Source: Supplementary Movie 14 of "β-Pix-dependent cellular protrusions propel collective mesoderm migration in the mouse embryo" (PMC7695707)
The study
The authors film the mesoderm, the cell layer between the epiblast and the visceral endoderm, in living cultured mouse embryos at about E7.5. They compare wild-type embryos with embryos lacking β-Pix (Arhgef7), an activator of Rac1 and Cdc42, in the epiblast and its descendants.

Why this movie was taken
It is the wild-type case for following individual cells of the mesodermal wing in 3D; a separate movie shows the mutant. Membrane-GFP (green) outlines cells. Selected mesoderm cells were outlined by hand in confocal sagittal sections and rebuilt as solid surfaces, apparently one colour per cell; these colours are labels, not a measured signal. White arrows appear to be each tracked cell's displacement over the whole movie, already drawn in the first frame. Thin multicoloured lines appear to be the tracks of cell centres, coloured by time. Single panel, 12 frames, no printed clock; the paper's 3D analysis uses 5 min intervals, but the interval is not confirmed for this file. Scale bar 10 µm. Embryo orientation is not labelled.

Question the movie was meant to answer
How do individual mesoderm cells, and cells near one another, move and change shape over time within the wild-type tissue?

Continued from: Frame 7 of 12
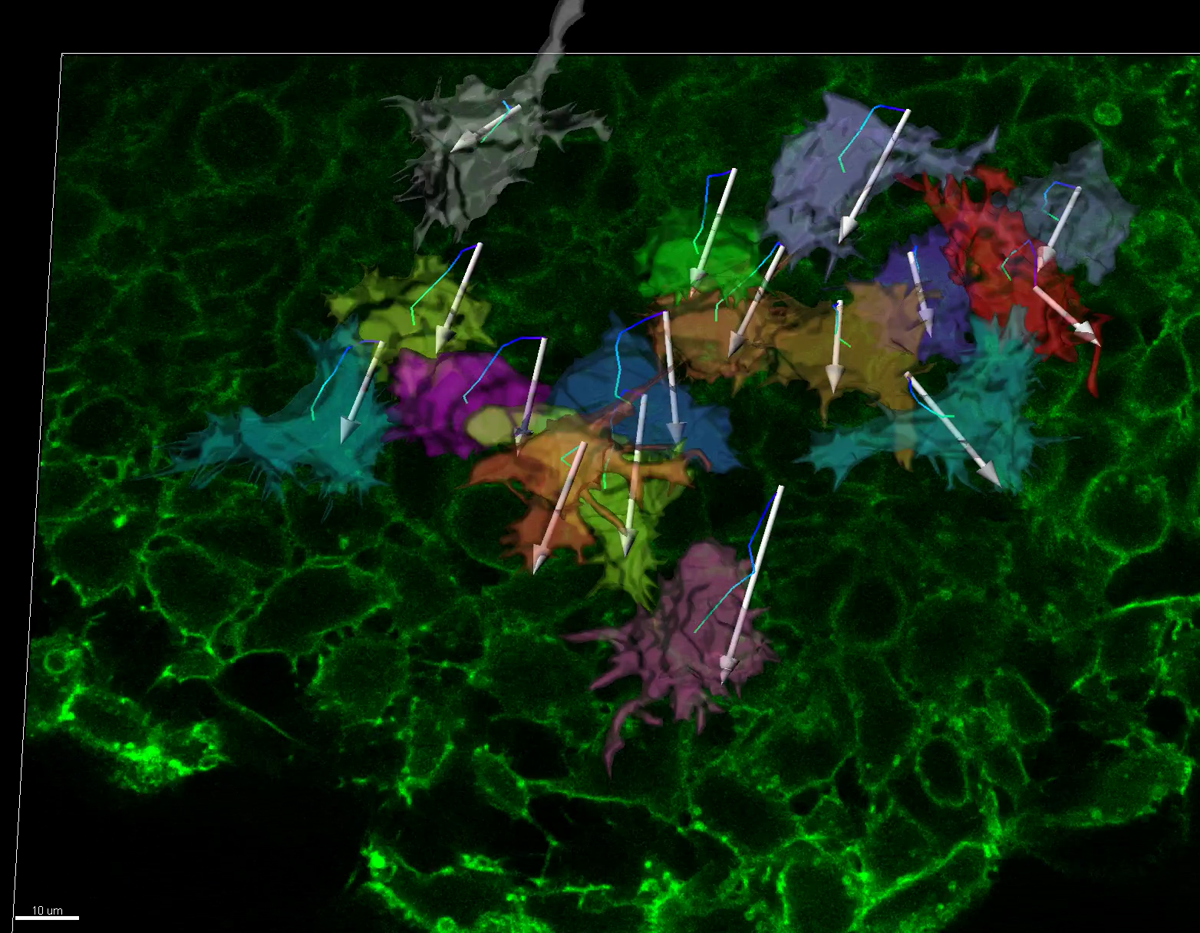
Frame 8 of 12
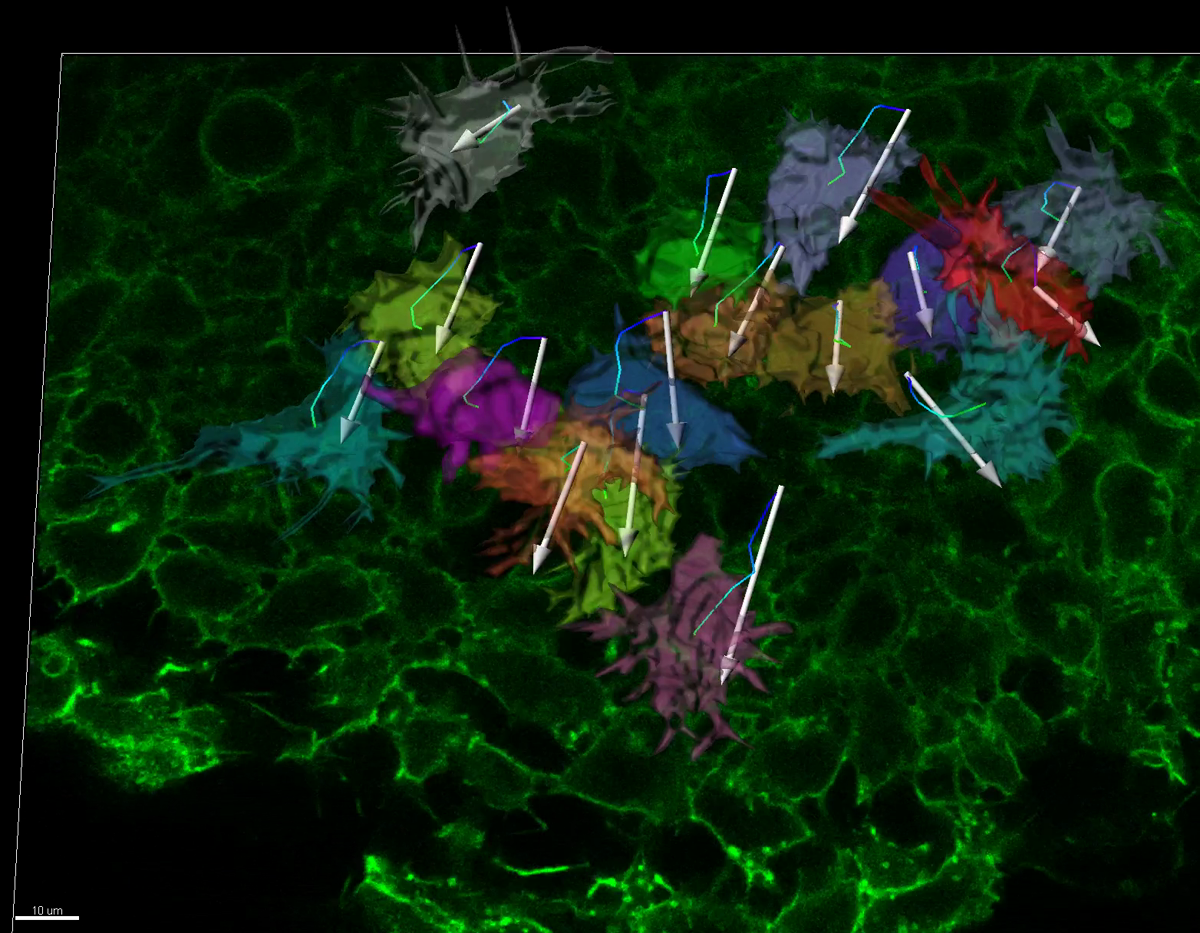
The mesoderm wing is pulling apart in direction: the foremost cell pauses to probe while one cell of the diverging flank turns away from the shared course. The leader withdraws its hooked process and puts out many short branches around its edge, with almost no shift of its centre, so even its favoured extensions do not always lead to a step.

At the flank, one cell moves about 5 µm sideways with its long rear process still extended, suggesting its tail is released late. Its flank neighbours do not go with it: the cell farthest out shifts only about 1 µm, and the spiky cell between them loses its narrow process and extends long ones on the opposite side with hardly any displacement. That weakens the idea that this process was setting its heading, and it makes a flank-wide strain an unlikely cause of the 5 µm step.

Farther back, another cell pulls in a tail roughly 12 µm long as its front broadens marginward, consistent with contractile rear retraction. The follower also gathers in the lobe laid over its neighbour, and its tip still overlaps the leader.

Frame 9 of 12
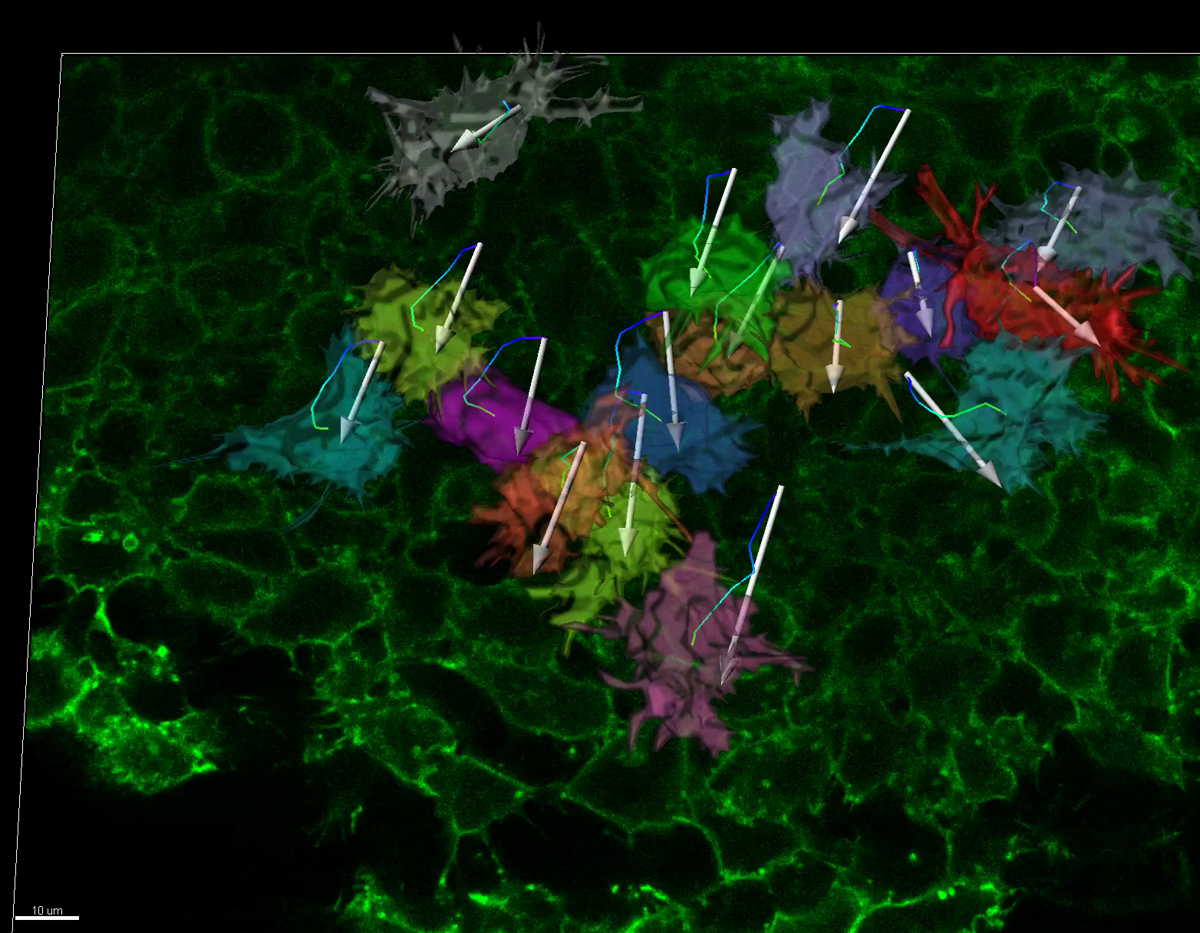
The diverging flank now commits to its own heading. Its spiky cell sends a broad, branched front about 15 µm away from the group while its centre follows by roughly 4 µm, along its eventual displacement. Thick processes stay stretched behind it, so the front advances before the rear releases. This qualifies the last note: losing its narrow process did not end the cell's directional bias. The cell beside it moves about 4 µm further as its long tail thins and shortens, supporting late rear release.

At the opposite flank, another cell retracts a sideways process by about 10 µm while its centre shifts about 3 µm the other way. Its neighbours on that flank and in mid-group take a similar sideways turn of 2–3 µm. Untracked membranes beside them move hardly sideways at all, so this turn is probably the cells' own, through rear retraction and change of shape, rather than drift; the leader does not share it.

The leader merges its short branches into a broader front and advances only about 2 µm. A branched neighbour extends a thin process across the follower to the leader's rear, a possible new contact.

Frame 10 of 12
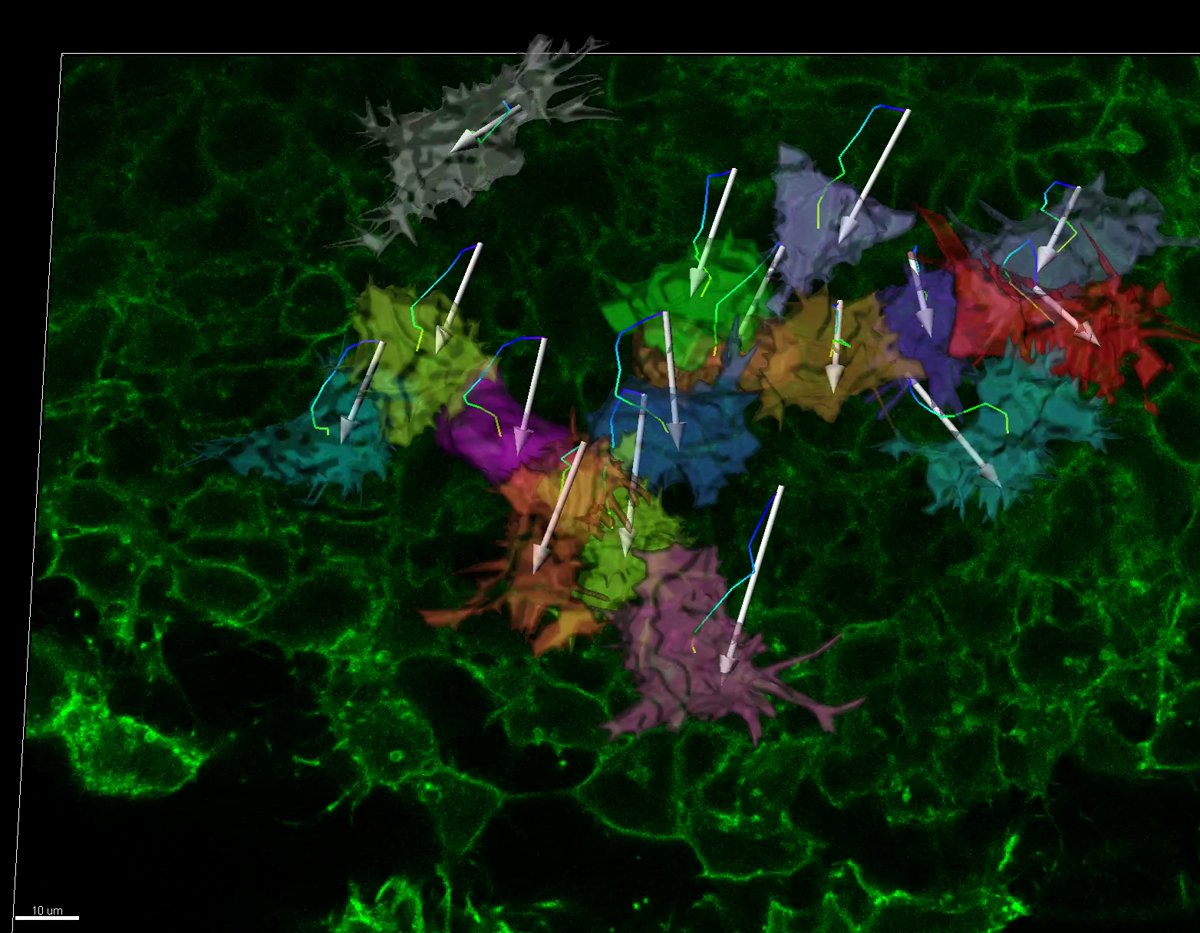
Most of the mesoderm wing swings back toward the embryo's margin, and several cells finally release their rears. Centres on both sides of the group bend this way by roughly 3–4 µm, while the leader moves only about 1 µm and one flank cell hardly shifts, so drift or tissue strain may contribute but is not uniform. One rear cell pulls in its trailing end by about 7 µm. In the diverging flank, the spiky cell shortens its thick rear branches and its neighbour's tail shrinks, completing the front-first sequence, probably by actomyosin contraction.

Near the front, neighbours trade space: the follower withdraws its forward lobe and becomes compact, as the branched cell pushes a forked front about 12 µm into that region. The branched cell's thin process to the leader is gone, another brief contact. The leader drops its narrow front, broadens, and sends branches about 8 µm sideways, toward where its net displacement ends, perhaps preparing to turn.

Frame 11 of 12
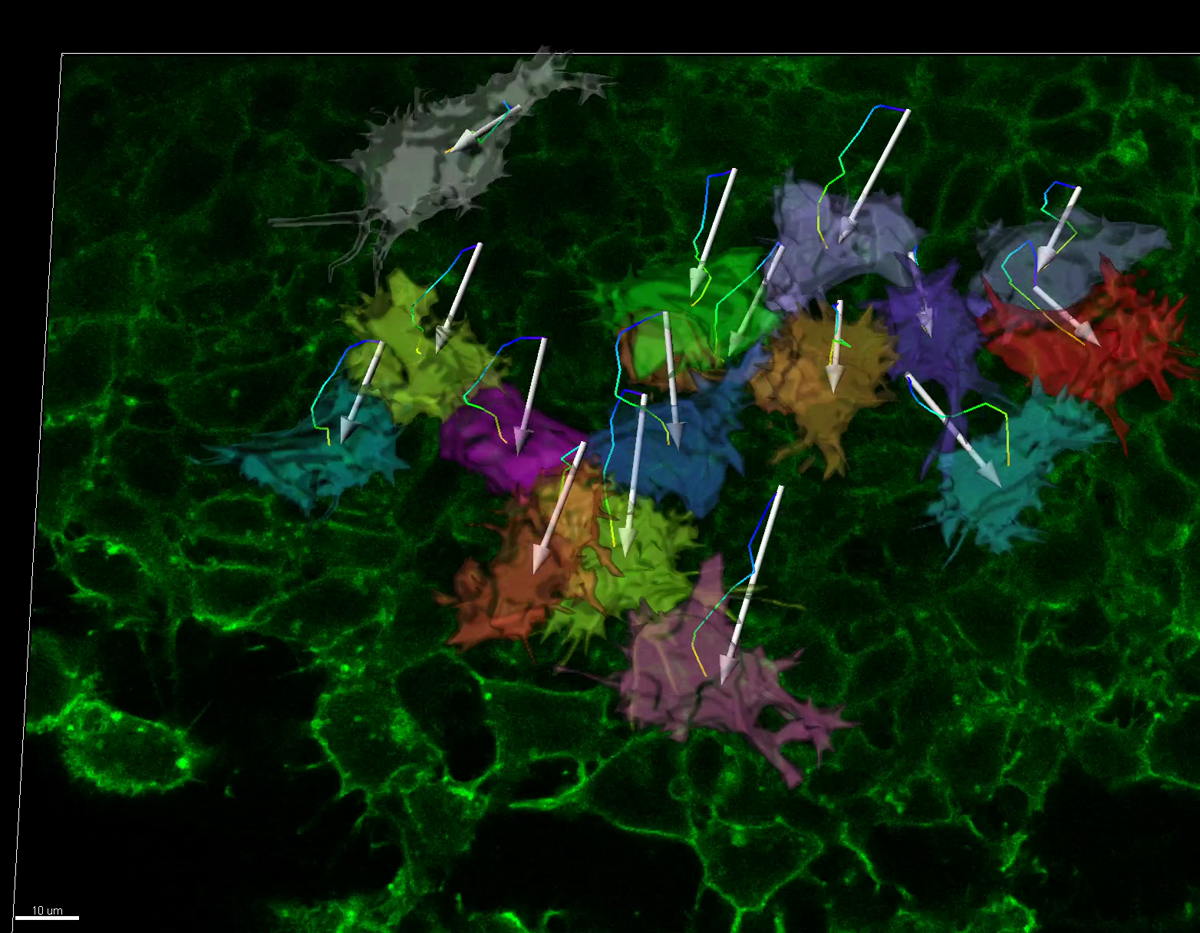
The leader and the diverging flank now convert last frame's protrusions and rear release into movement. The leader's centre advances about 4 µm and bends toward its net displacement, its front reaches roughly 7 µm nearer the margin, and its broad rear narrows to a pointed tail. This supports the earlier guess that its sideways branches prepared a turn, with contraction probably drawing in the rear.

At the flank, the spiky cell pulls in its remaining long rear processes and its centre moves about 5 µm along its own heading. The neighbour behind it spreads toward the vacated space and sends out a narrow process, another sign that neighbours share room. Beyond them, a cell swaps its sideways process for marginward travel of about 5 µm.

The follower reoccupies the front as the branched cell's fork shrinks, so that exchange was reversible. A mid-group cell trades side lobes for a marginward process with little movement of its centre. Cells on the opposite flank barely advance, which argues against uniform drift.

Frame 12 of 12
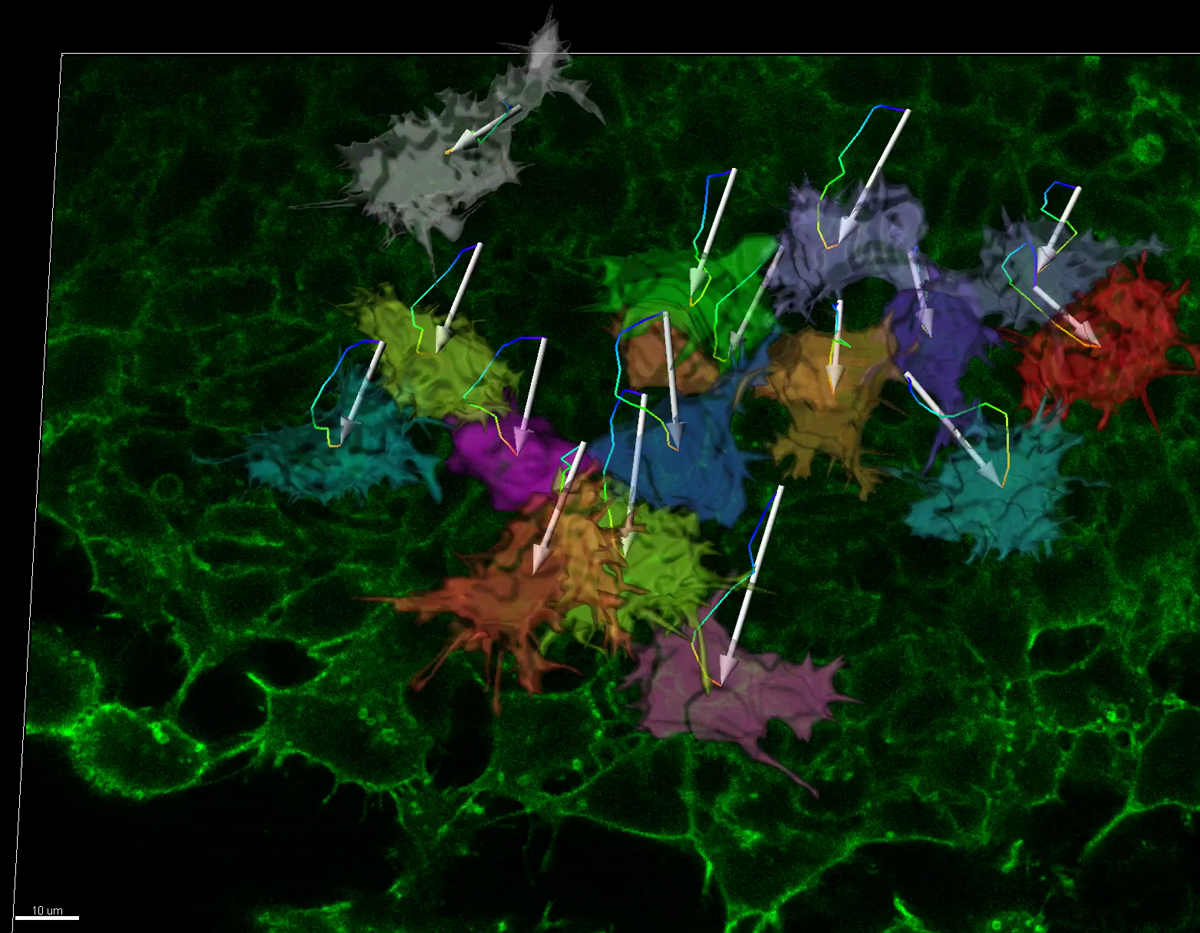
The wild-type mesoderm ends the movie still exploring, with marginward headings kept overall while shapes keep changing. The leader completes another rear release: its pointed tail shortens by about 8 µm, its centre gains roughly 3 µm, and its thick forward branches thin to a single process. In the diverging flank, the spiky cell pulls in trailing branches by about 6 µm for a 2 µm advance, and a nearby cell moves 3–4 µm marginward as it becomes more compact.

The branched cell beside the follower goes the other way, sending a process about 12 µm sideways into open space and several toward the margin. The follower keeps a fine process over the leader, so this apparent contact outlasts a single frame.

Many other centres shift sideways together by roughly 2 µm, opposite to their first steps. Untracked membranes shift about 0.5–1 µm the same way, so tissue movement explains part of this swing. Directed travel here thus combines uneven, unsynchronised cell cycles with a marginward movement shared by the surrounding tissue. The role of β-Pix needs the mutant comparison.

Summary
Mesoderm cells migrate by repeatedly exploring with protrusions, shifting the cell body and withdrawing the rear, while remaining in a loose group that is partly carried by its surroundings. The file shows no clock; the matching mutant movie's clock advances in 5 min steps, so this one probably spans about 55 min. In frames 1–3, many centres shifted sideways together while shapes changed quickly, and the foremost cell replaced a sideways process with a forked front and elongated. From frame 4 most cells turned toward the embryo's margin, as the leader's rear caught up. During frames 5–8 it stepped, released its rear again and paused to probe, while followers slowed. The diverging flank committed to its own heading in frames 8–11, front first and rear later. Rear release and marginward movement continued into frame 12, alongside another sideways swing.

The leader travelled about 32 µm net, but some cells only about 12–13 µm. Other mouse embryos show the same style: long protrusions extend and retract several times before the body moves, and losing Rac1 slows embryonic mesoderm (PMC6450669). Here GTPase activity, adhesion and contractility are inferred.

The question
This movie answers the question partly. It shows clearly that individual cells change shape unevenly and out of step: the leader extends, advances and shortens in frames 2–4, then pauses and turns in frames 8–11. Tracked cells share a broad marginward heading, yet one flank diverges, with single cells turning from about frame 8. The follower and branched cell exchange space in frames 9–11, and the leader receives brief apparent contacts from both.

How much of the shared heading is active migration is less clear. Untracked membranes also moved marginward, by roughly 10–15 µm beside one flank and about 18 µm near the diverging side. These may be migrating mesoderm themselves, or growth, drift or a changing section. Local divergence and the leader's extra travel are therefore safer evidence of cell movement than the common direction. Overlap in projection cannot prove contact, and hand outlining limits fine detail. Tracked cells in the mutant movie head in more mixed directions, but one embryo of each cannot establish what β-Pix does.

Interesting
The sideways swing in frames 1–3 and 5–6 is shared by untracked tissue, so much of it is whole-embryo drift or tissue deformation. The opposite turn in frame 9 is not, and that in frame 12 is only partly shared, suggesting cell movement or shape change. Confidence is moderate; tracking epiblast and endoderm nuclei alongside mesoderm would supply a reference.

Brief apparent contacts coexist with a largely preserved local neighbourhood: several mid-group cells remain beside the same neighbours in frames 1 and 12. In other mouse embryos, 16 of 24 colliding mesoderm pairs stayed attached for 2.5 h (PMC6450669), so repeated touching might maintain cohesion. Confidence is moderate; mosaic membrane labels and acute cadherin disruption could test it.

Long protrusions can fail, as in frames 5–6. The leader's pointed process precedes a diagonal course, but the tissue shares that diagonal until frame 6; only frame 7 shows the leader holding it alone. Anchorage and traction may select which protrusions steer. Confidence is moderate for the failure and low for steering. Imaging adhesion, actin and Rac1 activity together, then locally activating Rac1, would test this.

